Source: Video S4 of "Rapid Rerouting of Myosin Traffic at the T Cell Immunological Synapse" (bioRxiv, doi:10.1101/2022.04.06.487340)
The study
The authors ask how the actin networks of T cells direct transport myosins before and after an immunological synapse forms. In their ex vivo motility assay, cells settle on an antibody-coated coverslip, are opened with detergent, and their actin is fixed and stabilised. Purified fluorescent myosin is then added with ATP and single motors are tracked by TIRF microscopy. The cell is therefore not alive; only the added motors can move.

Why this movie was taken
It shows the non-activating condition for myosin-6, a motor that walks toward the pointed end of actin filaments. One Jurkat T cell on anti-CD28 alone (no anti-CD3), no inhibitor stated. Red: actin, TMR-phalloidin; per the methods, a single actin image was taken before the myosin recording. Green: recombinant myosin-6-GFP. The paper calls the projections at the edge of such cells surface-attached microvilli. Single panel, 30 × 30 µm, recorded at 2 Hz (0.5 s per frame, 301 frames, about 150 s); no clock or scale bar visible.

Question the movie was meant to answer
Where on the cell's actin does myosin-6 land and run, and do its runs have any preferred direction relative to the cell centre?

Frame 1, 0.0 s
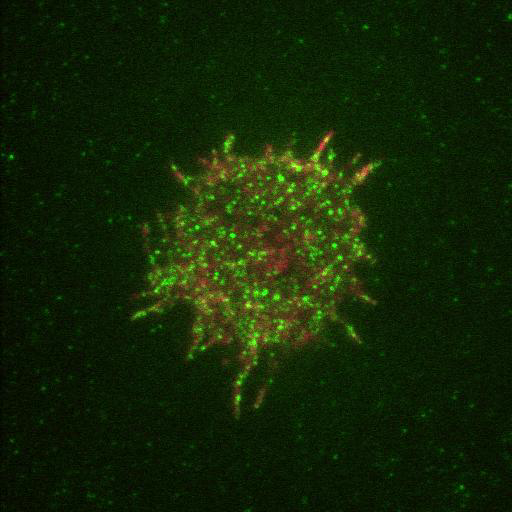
The system is the actin skeleton of a Jurkat T cell, opened with detergent and locked in place by fixation and phalloidin, with purified myosin-6-GFP and ATP supplied from outside. Myosin-6 steps toward filament pointed ends, so it can serve as a probe of filament polarity: where filaments are aligned, its runs should share a direction; where they are mixed, runs should scatter. In microvilli of other cells, bundled filaments keep their barbed ends at the tip, which predicts runs toward the cell body. Anti-CD28 alone should not trigger a full synapse, so this is the baseline architecture.

The motors are already bound across the roughly 13 µm footprint. Myosin-6 forms hundreds of discrete spots over the cortical actin, and it lines several surface-attached microvilli, including one about 4 µm long, from base toward tip. It is sparser over an actin patch near the centre, perhaps because those filaments are less accessible or lie deeper than TIRF reaches. The few dim spots on bare glass indicate that binding depends mostly on actin, with some nonspecific sticking. Because the actin is a single earlier image, only the motors can report movement, and one frame cannot yet separate runs from stationary binding.

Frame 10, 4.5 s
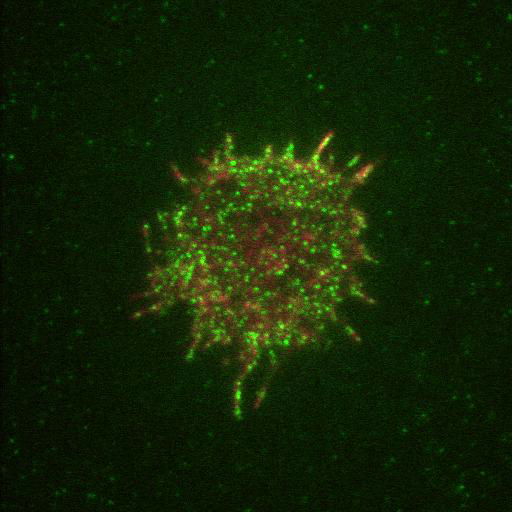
Myosin-6 is turning over quickly on a fixed actin scaffold, and on the microvilli some motors already move toward the cell body. Followed at every 0.5 s, one motor steps down the longest microvillus by about 0.4 µm in the first 4 s, and others leave the outer ends of the straight and thin upper right ones at about 0.1 µm/s. This is the direction expected of a pointed-end motor if barbed ends face the tips, but a few runs are only a start.

Over the body, the spot pattern is largely redrawn within about two seconds, while many spots on bare glass stay in place, as expected for motors stuck nonspecifically. Binding, stepping and detachment with ATP would together produce this difference, though photobleaching or blinking could remove some spots.

Microvilli are revisited rather than permanently occupied: the straight one gains and loses myosin-6, and short neighbours are better decorated by 4.5 s. The central patch that was sparse at first now carries some spots, while the region beside it is poorer, which weakens my earlier suggestion that its filaments are inaccessible or too deep.

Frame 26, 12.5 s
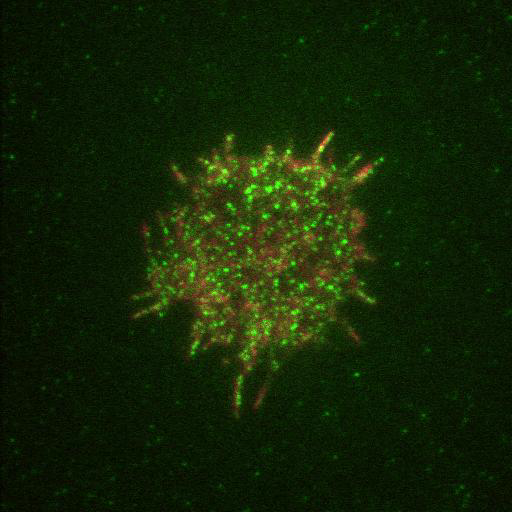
Myosin-6 appears to be near a binding steady state on this fixed scaffold: motors exchange over the cell body and make short inward runs along microvilli, yet build up neither at the centre nor at the tips. Between about 6 and 12 s a motor walks down a lower left microvillus from its outer shaft, and similar inward runs appear on the left side and at the right edge, about 0.5 µm long at 0.05-0.1 µm/s. These rates fit single myosin-6 motors measured in living cells, about 0.09 µm/s [PMC13003488].

The clear zone near the centre at 4.5 s is partly repopulated by 12.5 s. Microvilli vary independently: one at the lower right edge loses most of its motors, the longest stays decorated, and a spot sits at the far end of a protrusion at the upper right, so distal actin remains accessible.

New motors probably come from solution. One bright spot lands on bare glass at 8 s and stays put, while others seen there at 4.5 s are gone, so bleaching or release also affects stuck motors. Fresh landing along with short runs that end in detachment explains why inward walking leaves no pile-up.

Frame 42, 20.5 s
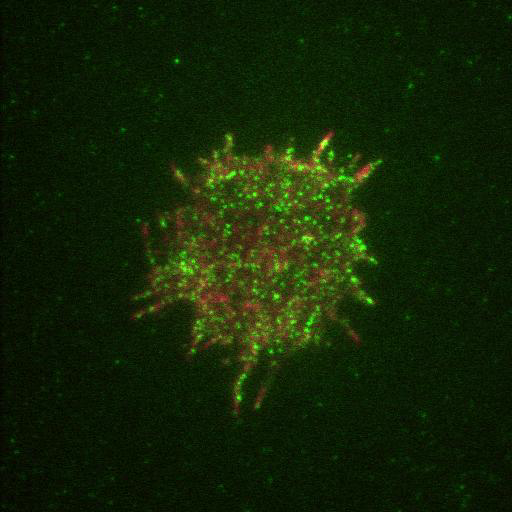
Myosin-6 is still exchanging quickly on the fixed actin, and one microvillus at the left margin now gives the clearest run so far. A motor that was near its outer end walks steadily inward, covering about 0.6 µm between 12 and 19.5 s at 0.09 µm/s, while its neighbour and a short microvillus at the upper left carry inward runs too. A shared direction within each protrusion implies aligned filaments with pointed ends toward the body.

Over the body, motors gather briefly in patches that then change. By 19-20.5 s bright motors cluster at the right edge, where a short microvillus that carried few at 12.5 s is decorated, and another group forms on the left side. Because the scaffold cannot remodel, these patches probably reflect chance landings plus local differences in available actin.

Near the lower right margin, several motors form an oblique row about 1 µm long at 20.5 s. This suggests a filament bundle within the cortex, though crowding could produce it by chance.

The longest microvillus stays occupied, while the broad one at the upper right loses motors along its shaft. One motor stuck to bare glass since 14.5 s has not moved, supporting fresh arrival from solution.

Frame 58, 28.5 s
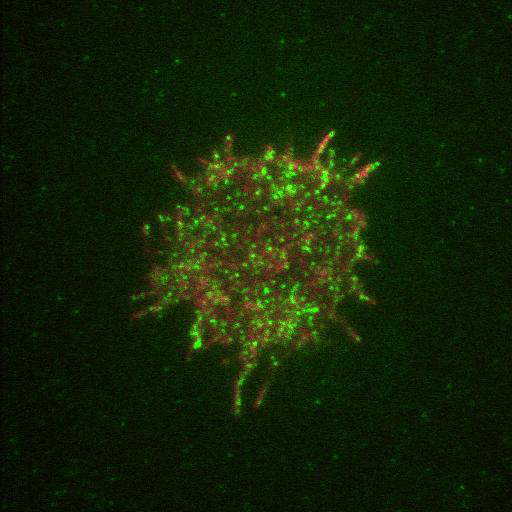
Myosin-6 keeps landing and leaving while inward runs continue on the microvilli. The left-margin motor goes on toward the base, from about 1.5 to 0.9 µm out by 27.5 s, and on the straight upper right microvillus a bright group creeps inward from 20 s to beyond 28 s, with a second motor following from the tip. Motors can thus be loaded distally and walk in.

Landing also acts alone. On a protrusion at the lower left, a bright group appears within a single 0.5 s frame at 27.5 s, partway along the shaft, after weaker motors had lined it at 27 s. That is far too abrupt for motors walking at 0.1 µm/s, so several probably bound together or an aggregate landed.

Motors become dense over the lower right of the body by 26 s and remain so at 28.5 s, while individual spots rearrange. Two upper right microvilli carry spots at their tips; with inward walking there, these have probably just landed.

The oblique row from 20.5 s does not persist, which weakens my suggestion of a filament bundle. On bare glass, a long-lived spot dims by 26 s without moving, suggesting partial bleaching.

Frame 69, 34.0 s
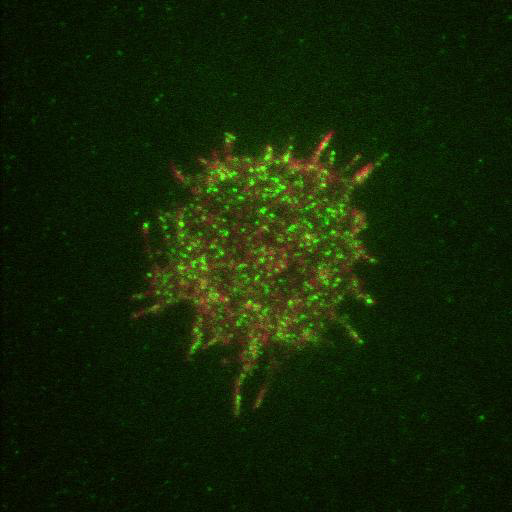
Myosin-6 keeps exchanging, but some motors now pause in place long enough to separate from both the fast turnover and the walkers. A bright group at the right edge forms by 31 s, stays put through 33 s and is gone at 34 s. The group on the lower left protrusion holds its place partway along the shaft from 27.5 s, shrinks by 33 s and then disperses, leaving weaker motors along the shaft.

At the left margin, a bright spot that landed on a microvillus tip around 28-29 s stays there throughout. A motor walking at 0.1 µm/s would have moved about 0.5 µm by now, so this is probably a stalled motor or repeated landing; the shaft below it had been used by an inward walker just before, so the track itself is passable.

Elsewhere walking continues: a motor on the lower right microvillus moves inward along its outer shaft from about 30 s, and one on the inner left neighbour does the same. The straight upper right microvillus loses its tip motor. On its broader neighbour, spots reach beyond the brightest actin, probably marking a thin distal bundle.

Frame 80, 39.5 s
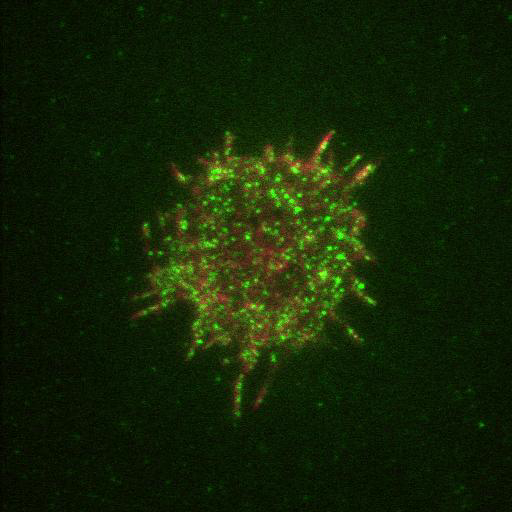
Myosin-6 walks inward on several microvilli at once in this interval. On the thin upper right microvillus motors move from near the tip to about mid-shaft between 33 and 39.5 s, on the lower right one the motor seen earlier continues toward the base at 0.07 µm/s, and on the inner left one a motor comes in from the outer shaft and then halts near the base. Stalls and runs on the same protrusion suggest obstacles or crowding, not mixed polarity, though that is a guess.

The broad upper right microvillus is harder to read. The motors on its thin distal extension are gone by 39.5 s, while motors build up on the outer part of the main shaft from about 37.5 s. That shift is about 1 µm in 5.5 s, or 0.2 µm/s, faster than the runs followed elsewhere, so loss at the tip plus fresh landing on the shaft probably contributes.

The straight neighbour regains motors along its shaft from 37 s, and the thin microvillus between them has a row by 39.5 s. Over the body, motors become dense near the right margin and the centre is poorer by 38.5-39.5 s. Similar patches have come and gone before, which argues for local fluctuation.

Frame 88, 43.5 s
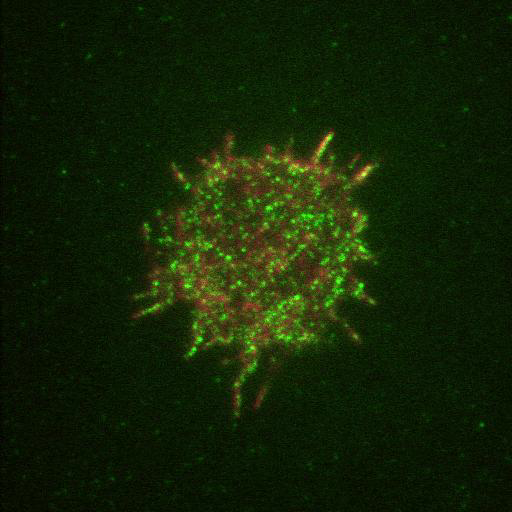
Myosin-6 reloads individual microvilli within seconds, so fresh landing works alongside walking. The broad upper right shaft loses much of its decoration by 40-41 s, then regains bright motors on the outer half from 41.5 s. A group simply walking toward the base should not return to the outer shaft, so landing from solution must contribute there.

The straight neighbour shows both processes on one bundle. A group already on its shaft creeps a few tenths of a micrometre closer to the body, while from about 41.5 s a separate bright spot appears at the tip and stays. The thin one between them loses its row.

On the longest microvillus, motors mark the proximal part near the body by 43.5 s, while much of its distal shaft, lined at 39.5 s, is poorer. Stepping toward pointed ends at the base would do this, but so would distal detachment with new binding near the base.

On the body, motors gather near the lower right margin and in a separate patch at the upper right by 43-43.5 s. Opposing changes across the cell fit local exchange.

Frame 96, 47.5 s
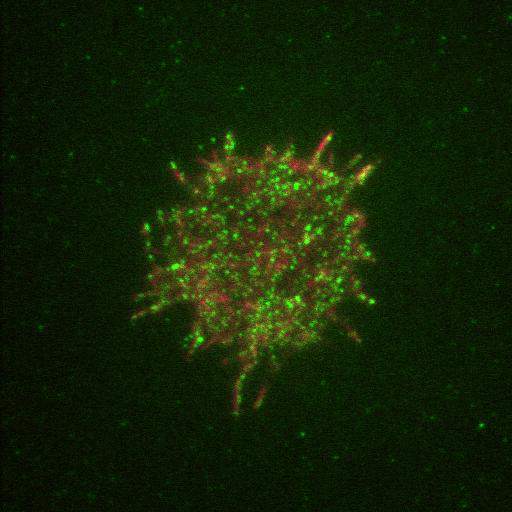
Myosin-6 continues to exchange on the fixed actin, with neighbouring microvilli gaining and losing motors independently while their walkers move in. On the straight upper right microvillus, motors that were on the mid-shaft at 40 s have moved inward to within about 1 µm of the base by 46-48 s, and a spot at its tip stays put; the broad one beside it stays decorated. On the lower right microvillus, motors waiting on the outer shaft also start inward.

On the upper left, a nearly bare microvillus gains motors from about 45 s and has a bright group near its end by 47.5 s. Fresh landing is the simplest explanation, because arrival by walking would mean moving outward, against the direction of the runs seen so far.

The lower left protrusion loses its outer motors by 47 s while a bright group remains nearer the body. Inward stepping fits, but motors were already there at 43.5 s, so distal release alone is enough. On the longest microvillus, the proximal group has faded, as expected if motors reaching the base detach or merge with the body.

A bright spot holds at a lower right tip from 45.5 to 47.5 s, probably a paused motor or repeated binding. The body's upper right patch disperses as another forms nearer the upper margin.

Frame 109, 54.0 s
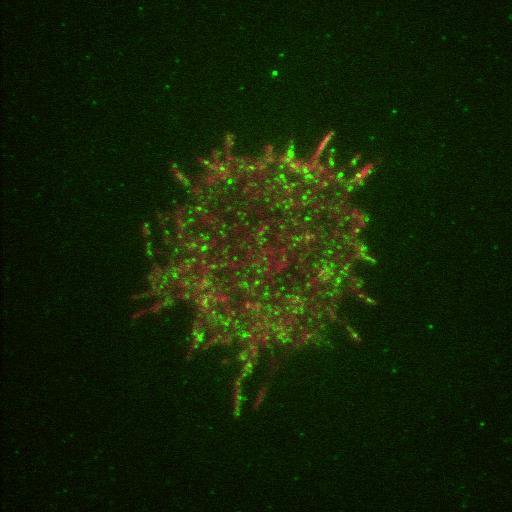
Myosin-6 keeps exchanging on the fixed actin, and inward runs go on at several edges. On the thin upper right microvillus a bright motor moves in from near the tip from about 49 s, on the lower right one another leaves the outer shaft, and on a lower left one a group walks in by about 0.5 µm up to 52.5 s. All three go slowly, about 0.05-0.06 µm/s, as if dense actin or neighbouring motors hold them back.

The actin-rich central patch is nearly free of motors at 53-54 s, while spots remain denser around it. Its filaments are reachable, so they may bind motors less often or hold them more briefly, or this may be a chance low. Either way, motors are not collecting at the centre.

On the broad upper right microvillus, motors line the shaft at 48.5 s, yet by 52-54 s the outer shaft is mostly bare and spots remain nearer the body. This fits inward stepping, but distal release with continued binding at the base would look the same. The longest becomes heavily lined near its base at 49.5 s and carries motors out to its tip by 54 s.

The lower left group near the body persists and only creeps inward, suggesting stalling or repeated landing. A bright spot appears on bare glass by 52 s and stays put, consistent with nonspecific sticking.

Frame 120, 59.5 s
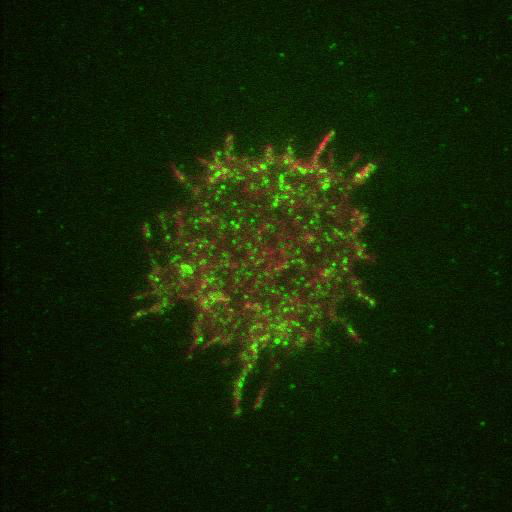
Myosin-6 makes its fastest clear runs so far on the longest microvillus: from about 54.5 s motors move from the distal shaft toward the body by up to 1 µm at 0.12-0.16 µm/s, while another nears the base. Over the same seconds a motor on a short upper left microvillus walks in by about 0.5 µm, so inward movement is common to protrusions on opposite sides of the cell.

Another sequence shows how landing can mimic inward walking. A short microvillus on the upper edge carries a bright group at 57-57.5 s; by 58.5 s it has dimmed, and a similar group sits about 1.4 µm further into the body, where it stays to 59.5 s. Covering that distance in 1 s is some ten times faster than the runs followed here, so separate detachment and landing are more likely. The upper body as a whole becomes dense from 57 s, fitting another local burst of binding.

The broad upper right microvillus regains motors along its outer shaft by 58.5-59.5 s. On the lower left, a microvillus nearly bare at 54 s has a bright motor near its tip from 55 s and others along its shaft by 59.5 s, again showing open distal actin. The bright motor on glass is gone by 55 s, so its sticking was brief or it bleached.

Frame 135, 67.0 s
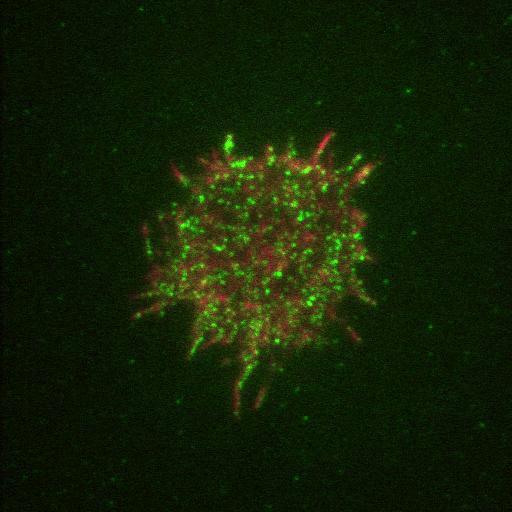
Myosin-6 shows a tip that feeds an inward run. On a lower left microvillus a bright spot has sat at the tip since 55 s; from 60 s a motor leaves the outer shaft and walks in by about 0.6 µm at 0.12 µm/s, while the tip signal stays, so the tip probably holds several motors or is refilled. By 67 s the outer shaft is lined. The longest microvillus carries further inward runs until 62-63 s and then clears distally, which inward stepping with release would produce.

The order of loading at one upper left microvillus differs. A bright group forms on the cortex near its base by 64 s and is still there at 67 s; its tip also carries a spot at 64 s, but the shaft between brightens only at 66.5-67 s. Motors delivered by walking should have crossed the shaft first, so the two groups probably landed separately.

Neighbouring microvilli again behave independently: the thin upper right one gains a row by 63-64.5 s and keeps it, as the broad one beside it loses many motors.

The persistent lower left group breaks up from 61 s, so that hold was reversible. Motors become dense along the right side by 66-67 s, while the centre stays relatively poor.

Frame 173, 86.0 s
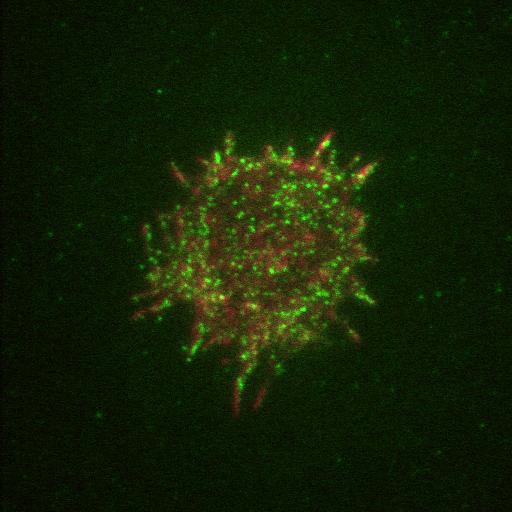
Myosin-6 stays near its binding steady state: the body is still densely occupied at 86 s, so landing from solution continues to replace motors lost to release or bleaching. A bright group right of the centre at 79.5 s is absent at 76.5 and 83 s, another brief clustering rather than a lasting collection site.

On the microvilli, inward runs remain the rule. A motor on the straight upper right one crosses its inner shaft to near the base by 77 s at 0.06 µm/s, one on the longest moves in by about 0.8 µm between 77.5 and 84.5 s, and one at the left margin runs 0.6 µm in 4.5 s. The longest favours its proximal half at 86 s, as inward stepping would predict. An apparent outward shift on the broad upper right microvillus from 82 s is an exception; motors landing in succession or an overlapping second bundle could explain it.

Microvilli differ in how long they hold motors. The heavily loaded upper left one is mostly cleared soon after 70 s, while one at the lower left stays lined throughout, probably by repeated landing on accessible actin. The straight upper right one is lightly loaded until a bright group sits on its outer shaft from about 83 s.

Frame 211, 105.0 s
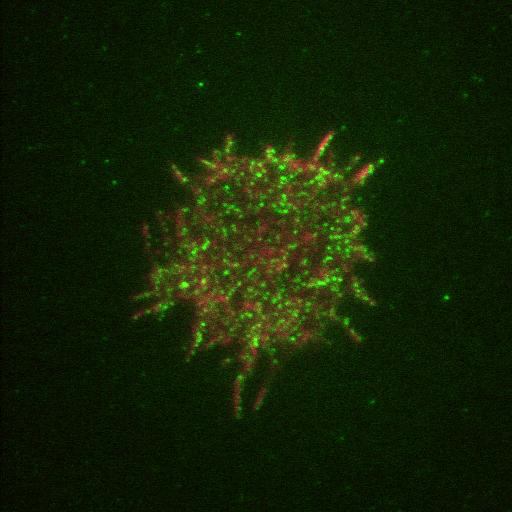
Myosin-6 keeps running inward on the microvilli while landing refills their outer parts. On a lower left microvillus a bright motor walks about 0.7 µm toward the base by 94.5 s at 0.08 µm/s, one on the straight upper right starts near the tip at 88.5 s and creeps in by about 0.5 µm, and the longest carries short inward runs at 93.5-96 and 97.5-101 s, the latter starting close to its tip.

The longest also argues against stable exclusion from its distal half. Its motors favoured the proximal shaft at 86 s, but by 105 s they line the distal shaft out to the tip. That actin is accessible; since the walkers go inward, the refill has to come from fresh landing.

Over the body, the centre is poor at 89 s, more evenly occupied at 95.5-98.5 s, then sparse again by 102 s as motors crowd the right side. A dense lower left patch at 95.5-98.5 s also disperses. These reversals fit fluctuating binding, with no lasting collection at the centre. The persistently lined lower left microvillus thins at 102 s and is lined again at 105 s, supporting repeated landing there.

Two bright motors on glass hold their places from 102 to 105 s, as expected for nonspecific sticking.

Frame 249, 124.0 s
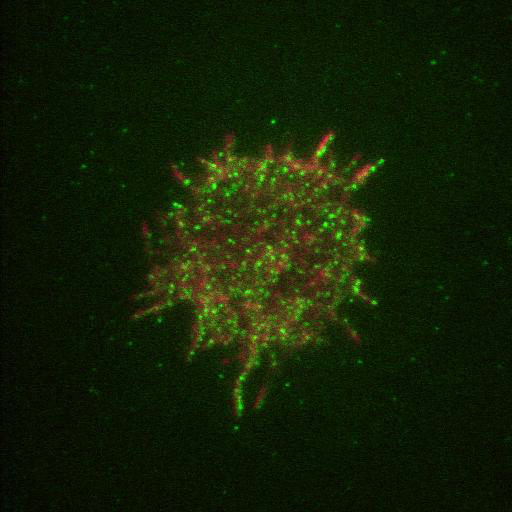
Myosin-6 shows long, slow inward runs on separate microvilli at the same time. On the inner left microvillus a motor walks about 0.7 µm toward the base between 106 and 122.5 s, on the broad upper right one a bright group moves in along the shaft from 113 s, and on the longest and a lower left one other motors do the same, at about 0.05-0.09 µm/s. Followed runs near the cell margin also point mostly inward here, so the aligned polarity probably continues a short way into the cortex.

The centre, by contrast, fills and empties faster than walking allows. At 114.5 s motors are dense around a sparse central area, especially toward the upper right. By 117.5 s some occupy that area, and at 124 s the central actin patch carries many spots beside a sparse strip to its left. Crossing about 2 µm in 3 s would be several times faster than these runs, so landing from solution probably supplies the refill.

The broad upper right microvillus is largely cleared at 108 s, gains motors from 111.5 s, and has one on its thin distal extension at 124 s. Its straight neighbour carries motors on its outer shaft from about 115 s. The longest is lined along most of its shaft by 124 s, as the upper left one keeps mainly a spot at its base.

Just beyond the longest microvillus, a motor holds still from 121 to 124 s, probably stuck to glass.

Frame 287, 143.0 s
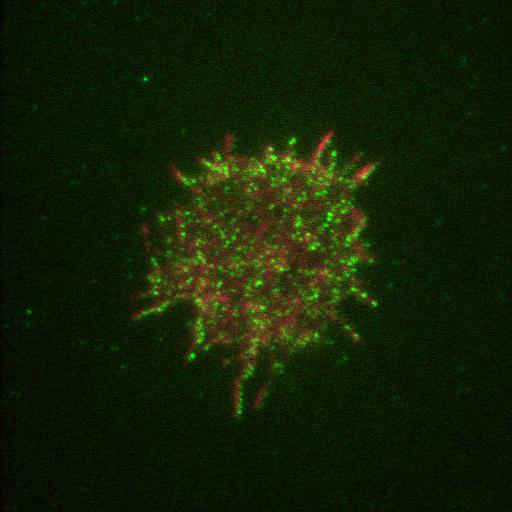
Myosin-6 keeps exchanging at near-steady occupancy, and its runs stay mostly inward. A motor on the longest microvillus walks from about 1.2 µm out right to the base between 126.5 and 138 s at 0.11 µm/s, and others move in on two lower left ones and, from 137 s, on the straight upper right one. On the broad upper right microvillus one group moves in, but another signal shifts outward along the shaft at 134-140 s. Since this protrusion is wide, it may contain more than one bundle, or motors may have landed one after another; the frames cannot tell.

Microvilli differ in how readily they hold motors. The longest remains lined along its distal shaft from 124 to 143 s, and two at the lower left are well decorated by 143 s, one with a bright spot at its tip. The one beside the longest stays sparse, although its actin is only a little weaker. Actin amount alone therefore does not set loading. Tight bundling, crosslinkers or leftover membrane could limit binding, but this is a guess. The straight upper right one is dimmer than before but not empty; its very bright actin makes its motors hard to see in the overlay.

On the body, bright groups at the right at 130.5 s and the upper left at 140 s are brief, and the centre thins by 136.5 s. Motors still do not collect centrally.

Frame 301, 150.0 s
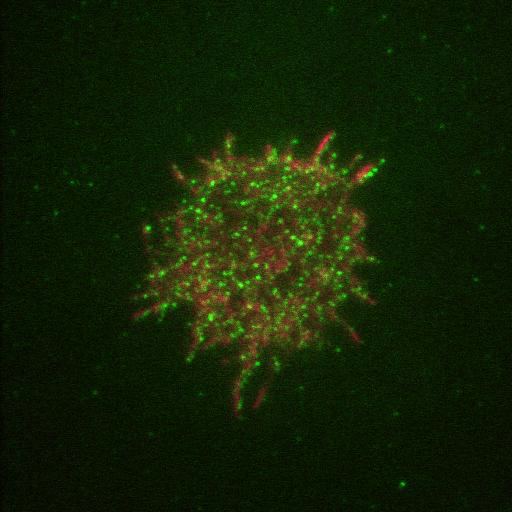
Myosin-6 ends the recording as it began, exchanging on the fixed actin, with plenty of motors still landing at 150 s and no net shift toward the centre. A motor on the lower right microvillus makes a last inward run to 146.5 s at 0.1 µm/s, and by 149-150 s that protrusion has few distal motors. The longest thins distally too. Walking in and release would both do this, and inward runs have been seen on both.

The actin-rich central patch stays relatively poor throughout this interval. Dense groups form at the lower right of the body at 147.5 s and near the upper margin at 149 s, and each disperses by the next view.

The broad upper right microvillus reloads at 149-150 s, from shaft to thin distal extension, so its earlier distal loss was reversible. The motors lie along one flank, probably because the motor image is slightly offset from the earlier actin image. Its straight neighbour is lined again by 149-150 s, though its bright actin hides this in the overlay.

Overall, myosin-6 lands across the cortex and on most microvilli, and its runs on microvilli have a clear preference: 58 of the 63 runs that could be followed for at least 3 s and 0.4 µm went toward the cell body, at about 0.08 µm/s.

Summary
This is a binding, walking and release system on a dead, fixed scaffold: myosin-6-GFP lands from solution on a Jurkat cell's phalloidin-stabilised actin, takes short runs with ATP, and detaches. At 0 s motors already cover the cortex and line many surface-attached microvilli. Within about two seconds the spot pattern on the body is largely redrawn, while many motors stuck to glass keep their places.

On the microvilli motors walk toward the cell body, from outer shaft or tip: at the left margin at 12-27.5 s, on the longest at 54.5-61 and 126.5-138 s, on a lower left one at 60-65 s, and on an inner left one at 106-122.5 s. Landing refills the outer parts, so the longest is lined to its tip again by 105 s. Some motors stall for many seconds, as at the left-margin tip from about 28 s. Dense patches on the body form and disperse. Occupancy stays nearly steady to 150 s (about 10% fewer spots), with no build-up at the centre or edge.

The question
The movie answers the question. Myosin-6 lands across the cortical actin and on most microvilli, from base to tip, with few spots on glass. On microvilli its runs point inward: 58 of 63 followed runs went toward the body, about 0.6 µm long at about 0.08 µm/s, whereas the same tracking on frames in shuffled order gives no bias. In the paper's myosin-5 movie the same kind of tracking gives almost only outward runs at the cell edge (111 to 1), the opposite direction, as expected if barbed ends face the tips. Speed and length match single myosin-6 in living cells, 0.09 µm/s and 0.54 µm [PMC13003488]. Within the cell body the preference fades: in the outermost micrometre 30 runs went in and 6 out, but within 3.5 µm of the centre 19 and 21, so the filaments there are probably mixed. Crowding makes the body tracks less certain than those on microvilli. Short runs ending in release explain why inward walking does not pile motors up at the centre.

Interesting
1. Microvilli differ in motor loading despite similar actin. The one beside the longest carries about 0.3 motors per µm, the longest about 1.3, although their actin signals differ little. Crosslinkers, tight bundling, leftover membrane or height above the glass could limit binding. The difference is sure, the cause a guess. Counting landings per actin signal, then staining for fascin, ezrin or membrane, would test it.

2. A few signals move outward, most clearly on the broad upper right microvillus at 82-86 and 134-140 s. This could be a second bundle of opposite polarity, or successive landings. It is uncertain. Sparser motors and electron microscopy of filament polarity would decide.

3. One left-margin microvillus tip holds a bright spot from about 28 to beyond 60 s, and again at 150 s, although motors walk along its shaft. It could be a stalled motor, a recurrent landing site or a small aggregate. The long hold is visible, the identity is not. Stepwise bleaching, spot-intensity calibration and an ATP-free control would help.

